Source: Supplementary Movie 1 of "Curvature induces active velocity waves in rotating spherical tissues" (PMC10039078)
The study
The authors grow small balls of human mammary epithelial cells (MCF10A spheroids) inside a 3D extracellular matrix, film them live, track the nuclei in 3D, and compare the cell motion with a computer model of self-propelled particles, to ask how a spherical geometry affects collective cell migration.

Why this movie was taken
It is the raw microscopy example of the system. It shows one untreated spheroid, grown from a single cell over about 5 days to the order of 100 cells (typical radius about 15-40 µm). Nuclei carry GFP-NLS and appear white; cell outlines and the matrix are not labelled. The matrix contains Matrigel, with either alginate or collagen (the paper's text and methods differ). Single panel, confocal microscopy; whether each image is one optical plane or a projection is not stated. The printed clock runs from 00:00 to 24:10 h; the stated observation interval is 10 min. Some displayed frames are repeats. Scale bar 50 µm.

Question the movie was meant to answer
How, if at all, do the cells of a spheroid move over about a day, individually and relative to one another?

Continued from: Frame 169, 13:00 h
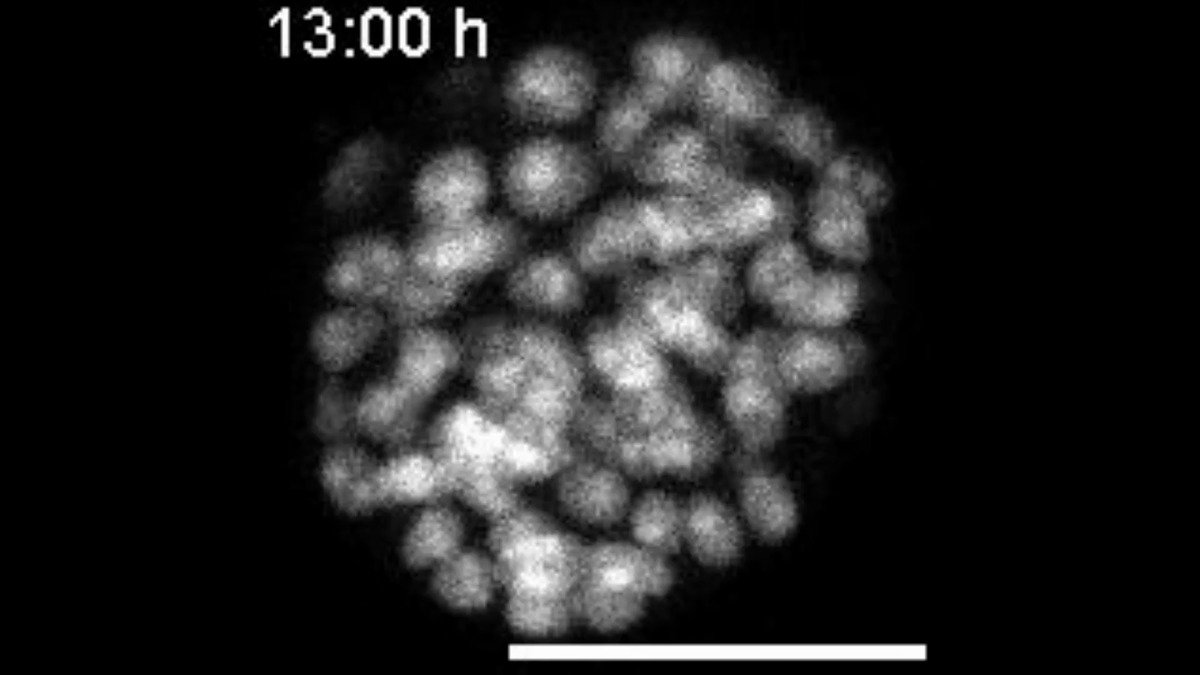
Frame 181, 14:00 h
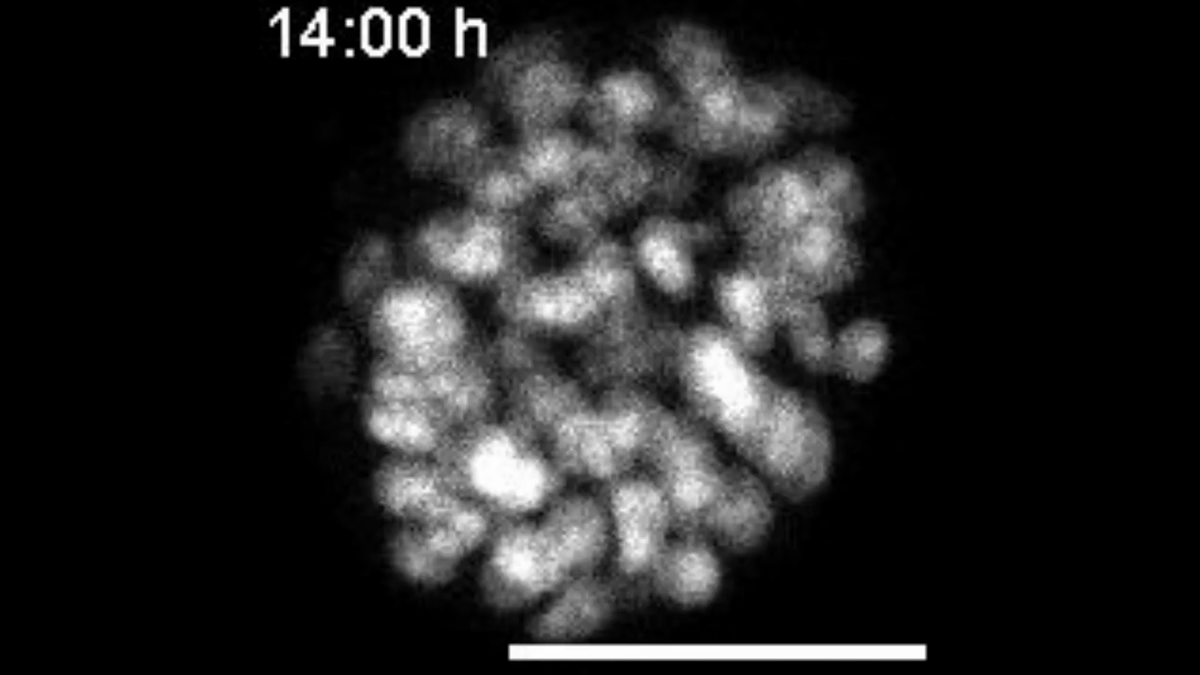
The spheroid turns counterclockwise strongly, at about 20 degrees per hour, while it also rolls, so the whole coupled body spins about an oblique axis. Right-flank cells climb about 16 µm per hour, top cells move left about 18 and left-rim cells descend, some fading at the edge. A nucleus on the upper right flank travels about 22 µm up and over toward the top in 50 min, a bright central one most likely about 22 µm up and left in the hour, and a bottom one climbs about 12 µm, whereas the bright lower-left cells hardly shift. The lower left is where turning and rolling would oppose each other, so slow motion there fits one rotating ball better than a caged region.

From 13:20 to 13:40 curved dark gaps set off a file of right-flank nuclei from paler inner ones. Two neighbours in that file stay about 15 µm apart from 13:30 to 14:00 as they move 9-11 µm, probably held by adhesion while outer cells pull on matrix. The gaps partly revive the layered reading, but establish no lumen.

A dimmer nucleus emerges beside the lowest bright one in the file; their unequal brightness suggests that rolling exposed a neighbour, rather than division.

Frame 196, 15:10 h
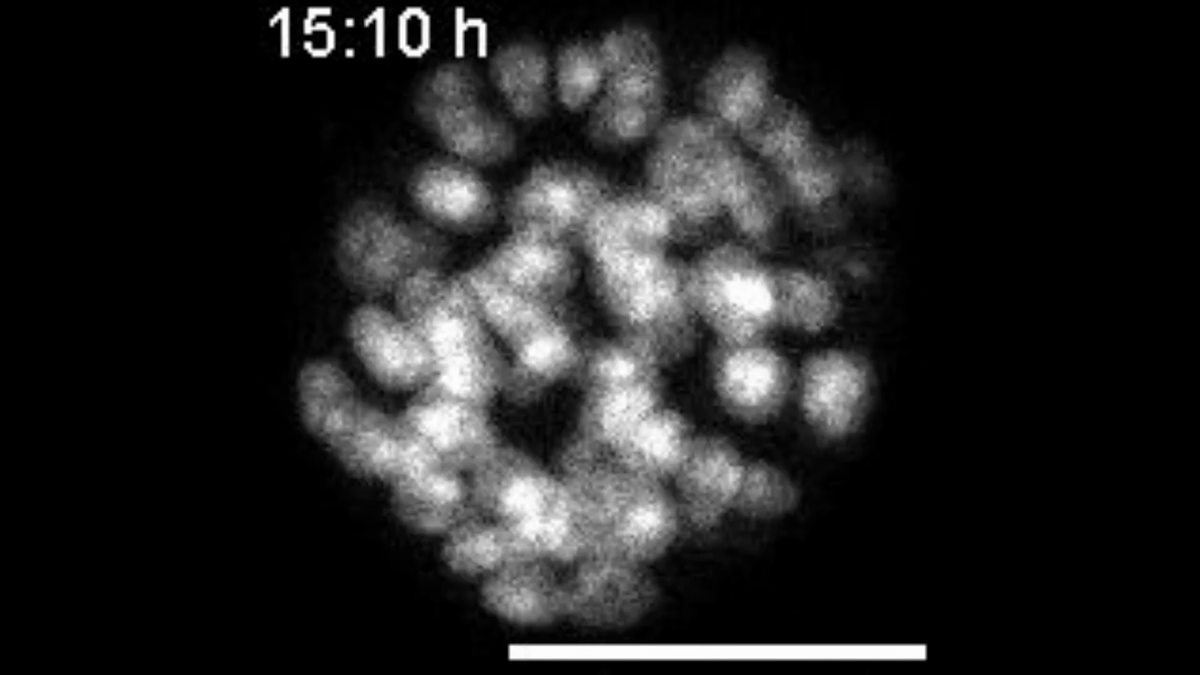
The spheroid's counterclockwise turn peaks at about 25-28 degrees per hour from 14:00 to 14:40, then eases to about 17 by 15:10, while rolling continues; together these support an oblique axis. The bright left-rim nucleus moves about 12 µm outward and down by 14:50, an isolated right-rim nucleus most likely climbs about 17 µm, and a bottom-right nucleus moves about 9 µm right and up by 14:40. Top cells sweep left fastest, at more than 20 µm per hour, whereas lower-left cells barely shift until 14:50. Two upper-right neighbours travel about 7 µm between 14:30 and 14:50 while staying about 9 µm apart, so they move as a unit, probably through adhesion while outer cells pull on matrix.

The brightest right-flank nucleus climbs about 11 µm and changes from elongated to compact by 14:30. Rolling probably turns it toward end-on; its GFP-NLS stays concentrated, so mitosis is not indicated.

By 15:10 dark gaps, one about 10 µm wide, separate the inner nuclei. A dim gap seen nearby at 14:50 may have been carried there. Cytoplasm or small cavities could explain them, but no lumen is established. The cluster stays about 70 µm across.

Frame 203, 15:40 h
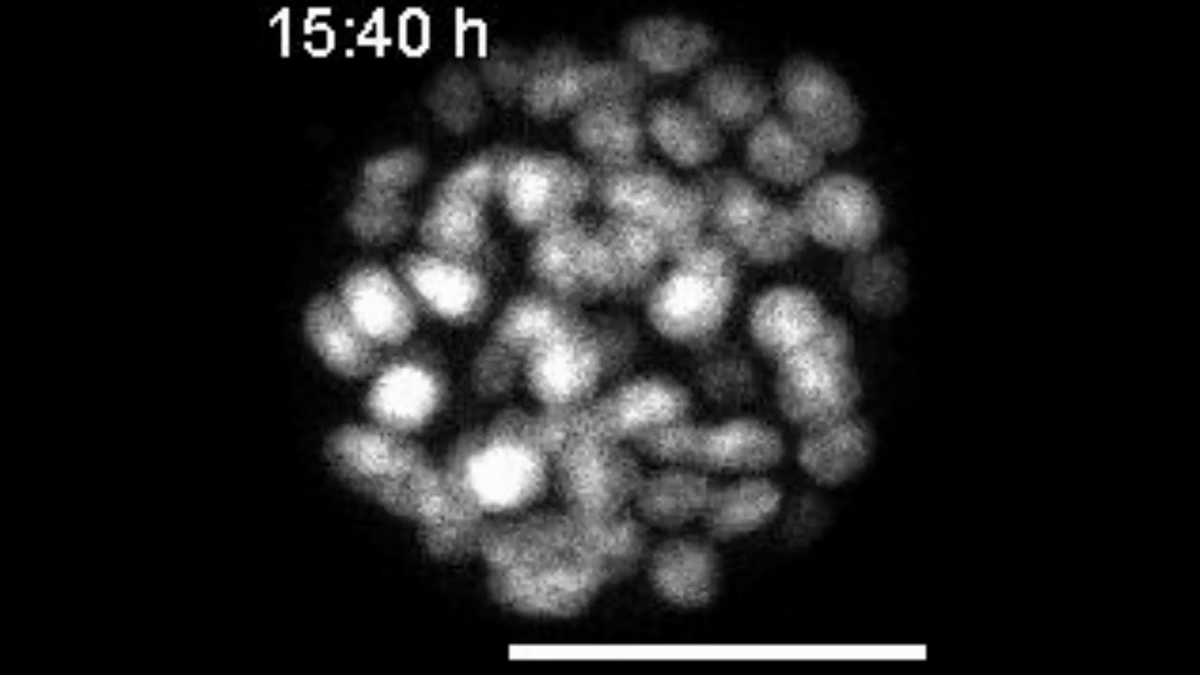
The spheroid's motion swings back toward rolling, with the whole epithelium carried up and left. A bright right-flank nucleus covers about 12 µm in 30 min at a steady pace, and a central one about 9 µm, mostly after 15:20. Left-flank cells now move outward and slightly up instead of descending, so the counterclockwise turn seen earlier is weaker, although right-rim nuclei still climb 7-11 µm.

Nuclei brighten or emerge along the right and lower-right margins while those at the upper left fade, as expected if cells come over one edge and leave over the other. Two left-flank neighbours travel 7-11 µm while staying about 8-9 µm apart, probably held by adhesion while outer cells pull on matrix.

The upper central dark gap travels about 10 µm with its neighbours, whereas faint nuclei enter the lower one, so neither establishes a lumen. One right-rim nucleus becomes two lobes, then two nuclei; with no preceding dim phase, rolling probably exposed a neighbour rather than division.

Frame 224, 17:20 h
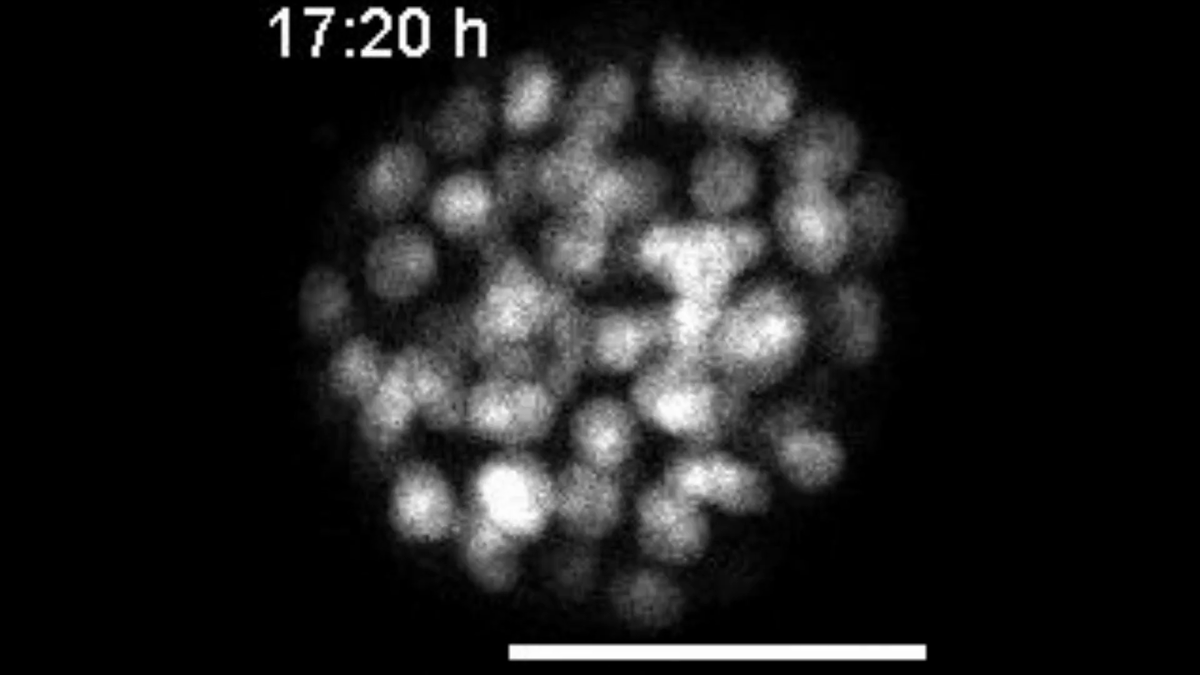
The spheroid sustains its roll for another 100 min, with cells across the middle carried up and left at about 19 µm per hour, among the fastest so far. A counterclockwise turn rides on it, easing to about 8-11 degrees per hour around 16:30 and strengthening again to 15-18 after 16:50, so the axis keeps wandering. A left-of-centre nucleus most likely travels about 13 µm from 16:00 to 16:40, then slows at the left rim and dims there by 17:20. A bright right-flank nucleus covers about 12 µm from 16:10 to 16:40. New nuclei brighten along the lower-right margin, so cells are probably still coming over that edge and leaving over the opposite one, while lower-left nuclei scarcely shift after 17:00.

Two right-flank neighbours move about 6 µm from 17:00 to 17:20 yet stay 11-12 µm apart, consistent with adhesion coupling them while outer cells pull on matrix. The central dark gaps break up by 17:00, again favouring shifting spaces between nuclei over a stable lumen.

Near the centre, a dim patch about 10 µm wide at 16:20 is replaced by two abutting, similar nuclei at 16:40. They could be daughters, but full-sized nuclei so soon make rolling into focus at least as likely.

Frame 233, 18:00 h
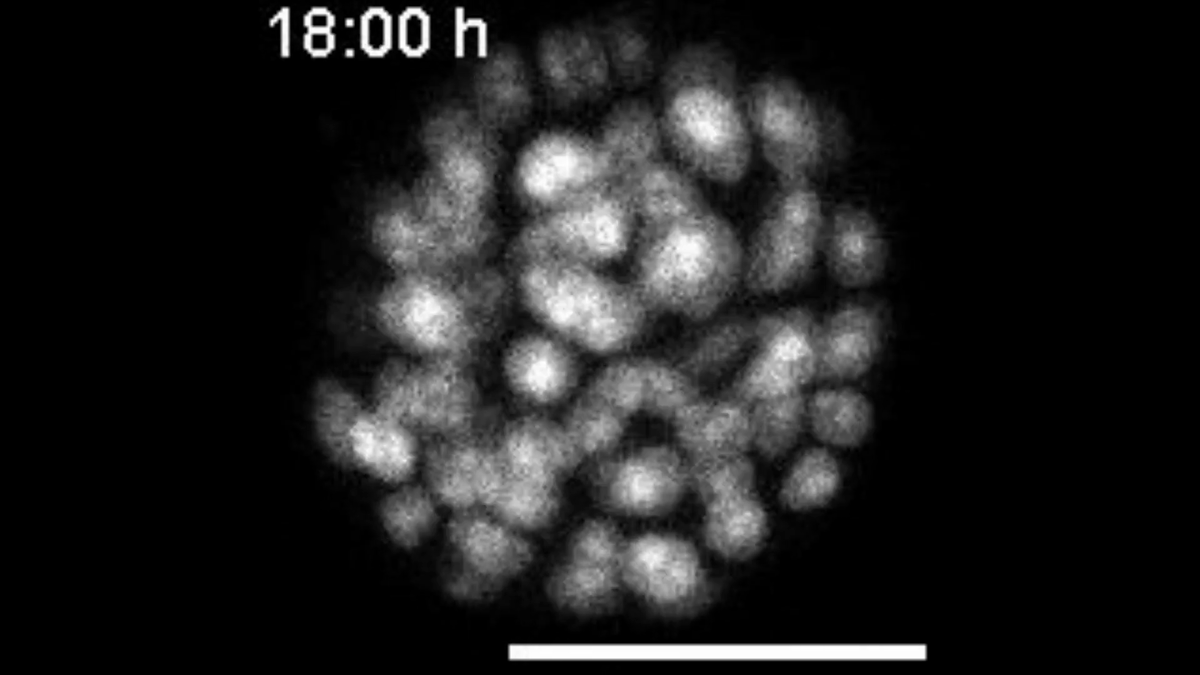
The spheroid rolls on as one coupled epithelium and keeps a strong counterclockwise turn of about 16-21 degrees per hour, so its axis is clearly oblique. Cells across the middle and right flank travel about 11-18 µm up and left in 40 min, top cells sweep left about as fast, and left-rim cells slip outward or downward, while nuclei near the bottom move only about 4-5 µm.

Cells emerge one after another along the lower-right margin from 17:30 to 17:50, while a left-rim nucleus and those along the top dim. This is good support for movement over opposite edges. Two central landmarks stay 13-14 µm apart while travelling about 12 and 17 µm, and another central pair keeps 8-10 µm throughout, consistent with adhesion coupling them as outer cells probably pull on matrix.

The merged bright nuclei right of centre separate by 17:30, and the lower landmark becomes two-lobed by 18:00. Neither shows a preceding dispersal of GFP-NLS, so overlapping neighbours coming apart in view is likelier than division.

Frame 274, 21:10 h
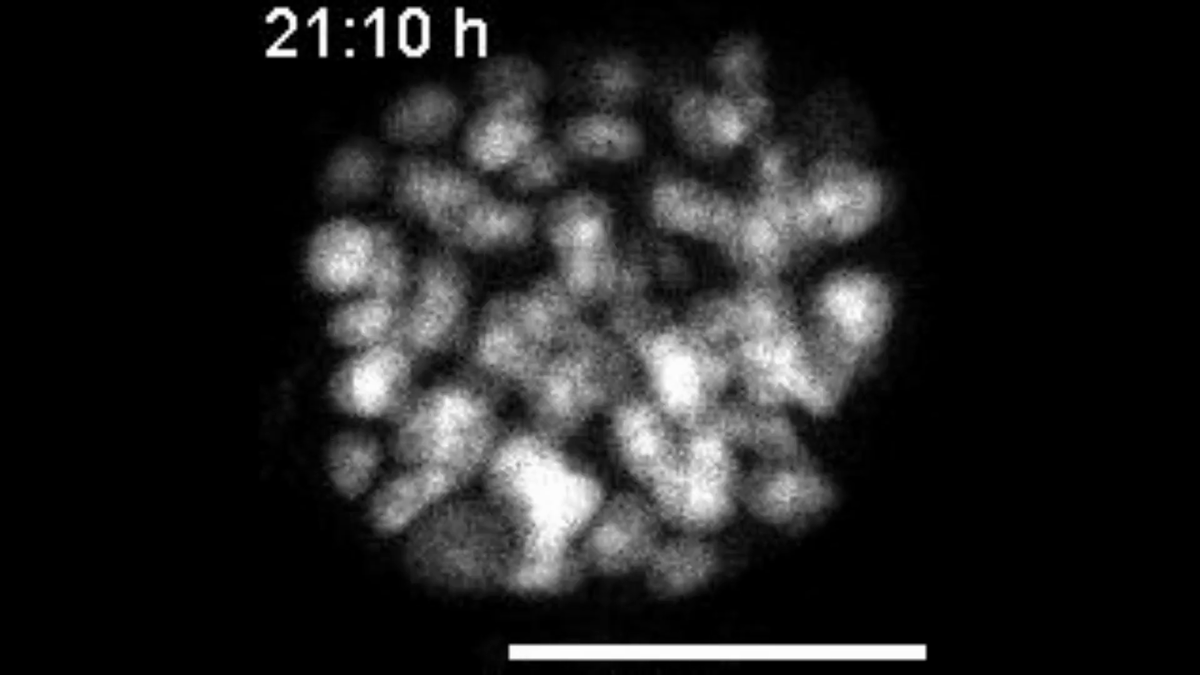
The spheroid keeps rolling up and to the left as one coupled epithelium, but its in-plane turn dies away and then reverses. Counterclockwise turning falls from about 16 degrees per hour at 18:00 to nearly none by 19:00, and from 19:40 to 21:10 a weak clockwise turn of about 4-10 appears: left-rim cells now rise faster than right-rim ones, and bottom cells move left faster than top ones. The roll outlasts this, with central cells still moving about 15 µm per hour, so the axis has probably swung through the image plane as the balance of outer-cell traction shifted. A bright lower-left nucleus most likely covers about 13 µm from 19:30 to 20:40, and a bottom one about 15 µm from 20:00 to 21:10. The cluster stays about 70 µm across with no visible escape.

Evidence for division is weaker here. A broad, evenly grey central patch, about 12-14 µm wide at 19:30, is already three-lobed by 19:40 and resolves into three nuclei by 19:50, so overlapping nuclei coming apart is likelier than mitosis. A dim patch about 12 µm wide lies at the lower left from about 20:50. It could be a rounded cell with dispersed GFP-NLS or an out-of-focus nucleus; no compact nucleus is seen to disperse there.

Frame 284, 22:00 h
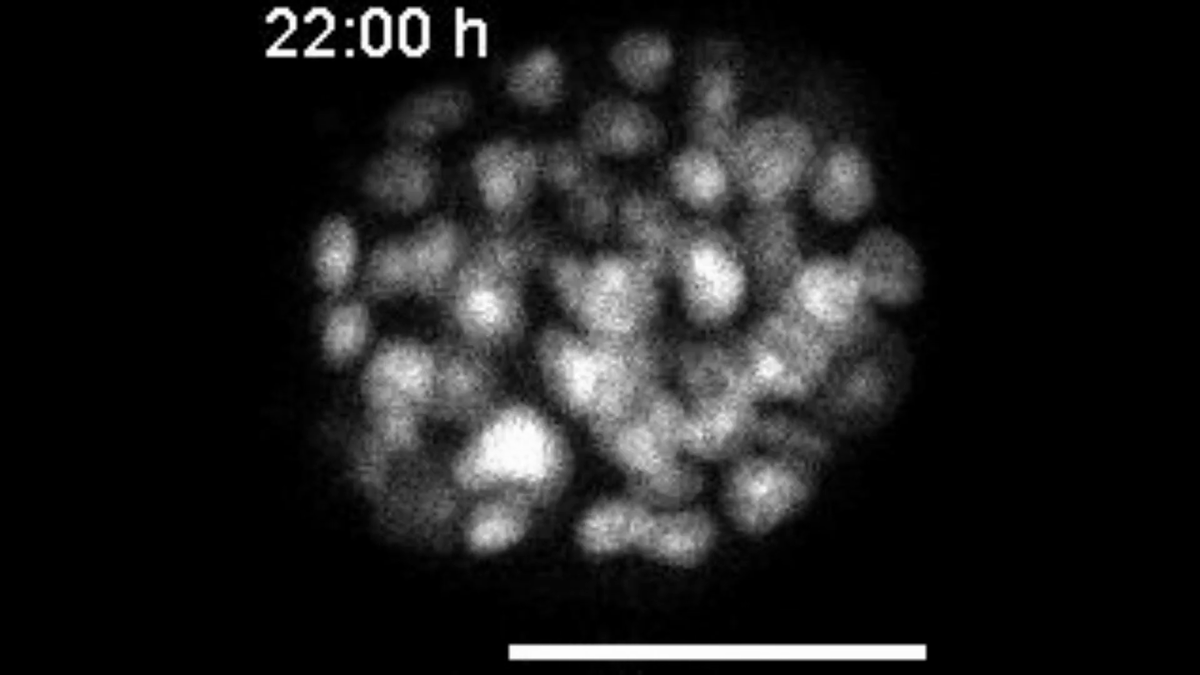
The spheroid keeps rolling up and to the left, with little turning left in either sense. A central nucleus most likely travels about 14 µm in 50 min. Left-rim cells do not descend: the upper one narrows almost in place, as if carried to the edge. The bright right-flank nucleus shifts only about 4 µm, while fresh nuclei appear outside it by 21:50, so cells are probably still coming over that edge. Slow edges and a fast face fit an axis near the image plane.

Two top neighbours each move about 7 µm from 21:20 to 22:00 while staying 12-13 µm apart, consistent with adhesion coupling them as outer cells probably pull on matrix.

The lower-left dim patch persists throughout and is carried about 8 µm with its neighbours, so it is probably a real cell. Its mitotic reading is doubtful, however. It has now stayed at about 30-40% of typical nuclear brightness for more than an hour without any sharp loss or recovery, whereas the earlier patches that followed a compact nucleus lasted about 30-50 min. A nucleus lying out of focus, or an unusually long mitosis, would both fit. The bright cluster beside it separates as overlapping nuclei move apart, without evidence of division.

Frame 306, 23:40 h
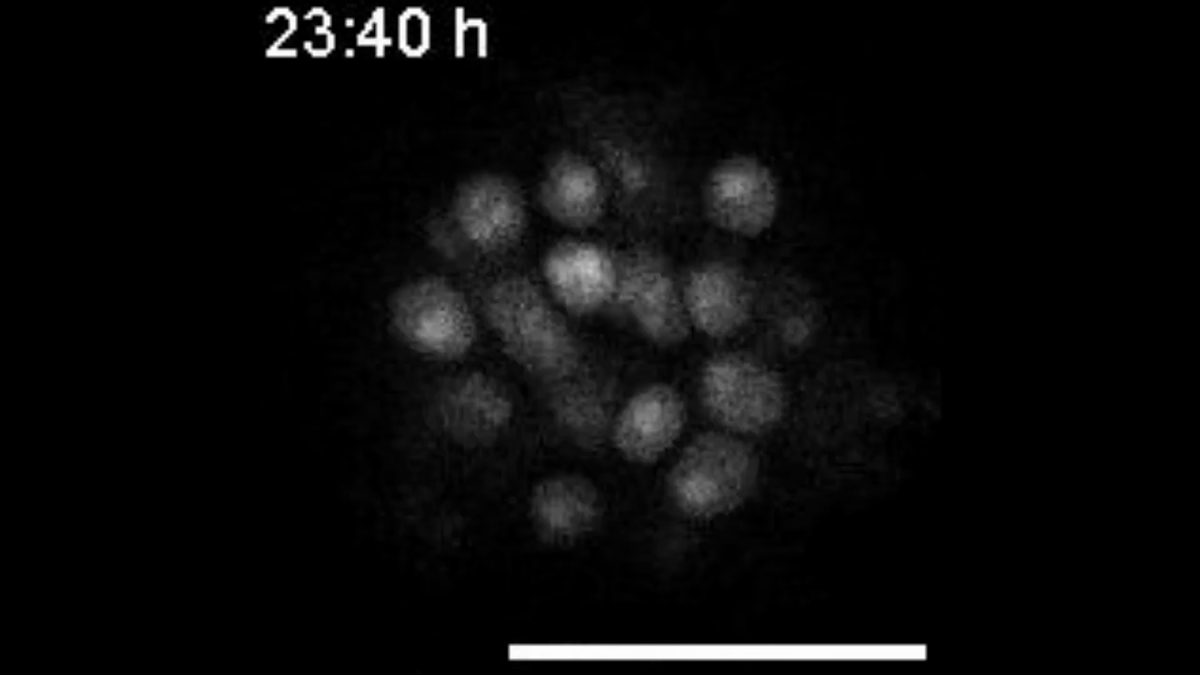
The spheroid keeps moving as a coupled epithelium until 23:30, but it slows and now runs more left than up: central cells average about 8 µm per hour, roughly half the speed of the afternoon hours. The brightest nucleus right of centre travels about 14 µm from 22:00 to 23:20 at a nearly steady pace, while the upper right-flank nucleus moves only about 7 µm. Weaker outer-cell traction or an axis turning toward the line of sight could explain the slowing, although in-plane turning stays slight. The two left-rim nuclei dim almost in place and are lost by 23:10, as expected if cells pass over that edge. The bright lower-left nucleus separates from a dimmer neighbour, most likely because overlapping nuclei come apart. The dim patch beside them fades gradually, about two hours after it appeared, without compacting into daughters, so an out-of-focus nucleus is likelier than ordinary mitosis.

At 23:40 only about a dozen dimmer, rounded, well-spaced nuclei are clear, across about 47 µm. This is probably a change of imaging depth toward a cap of the spheroid, not shrinkage or mass death: it comes between two images 10 min apart, and the nuclei are neither fragmented nor condensed. Individual cells therefore cannot be followed across it, and it says nothing about whether rolling continues.

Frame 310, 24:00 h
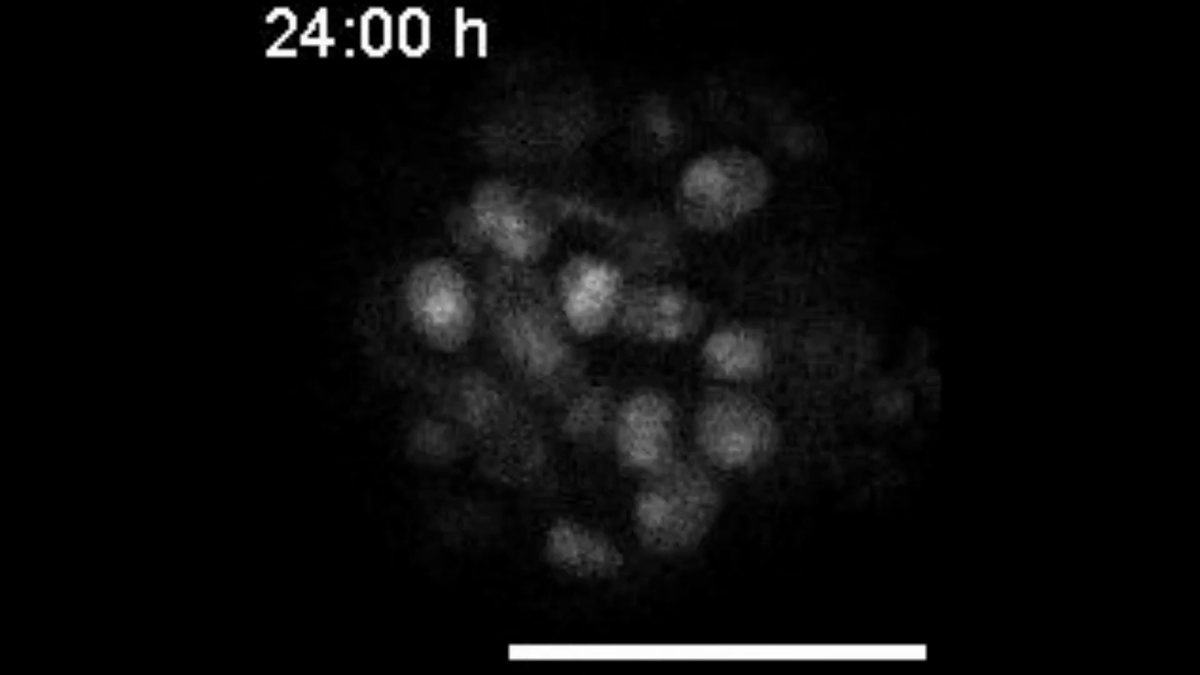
The spheroid's cells are still moving together in this newly imaged region, so coordinated motion outlasts the break at 23:40. Central and right-flank nuclei now travel mainly down and somewhat right, opposite to the earlier up-left roll: about 2.5-3 µm for two central neighbours and 7 µm for a right-flank nucleus, mostly by 23:50. If the focal depth crossed to the opposite cap, the far side of a rolling ball would move this way, so a true reversal is not required, although it cannot be excluded.

A modest clockwise turn accompanies it: left-rim cells rise about 2 µm as lower-right cells shift 5-6 µm down and left. These differing directions argue against simple drift. The central neighbours stay about 9 µm apart, consistent with adhesion coupling them.

One top nucleus fades to a thin streak while faint nuclei emerge at the margins, probably through movement in depth. No division is identifiable, and twenty minutes is too short to fix the axis.

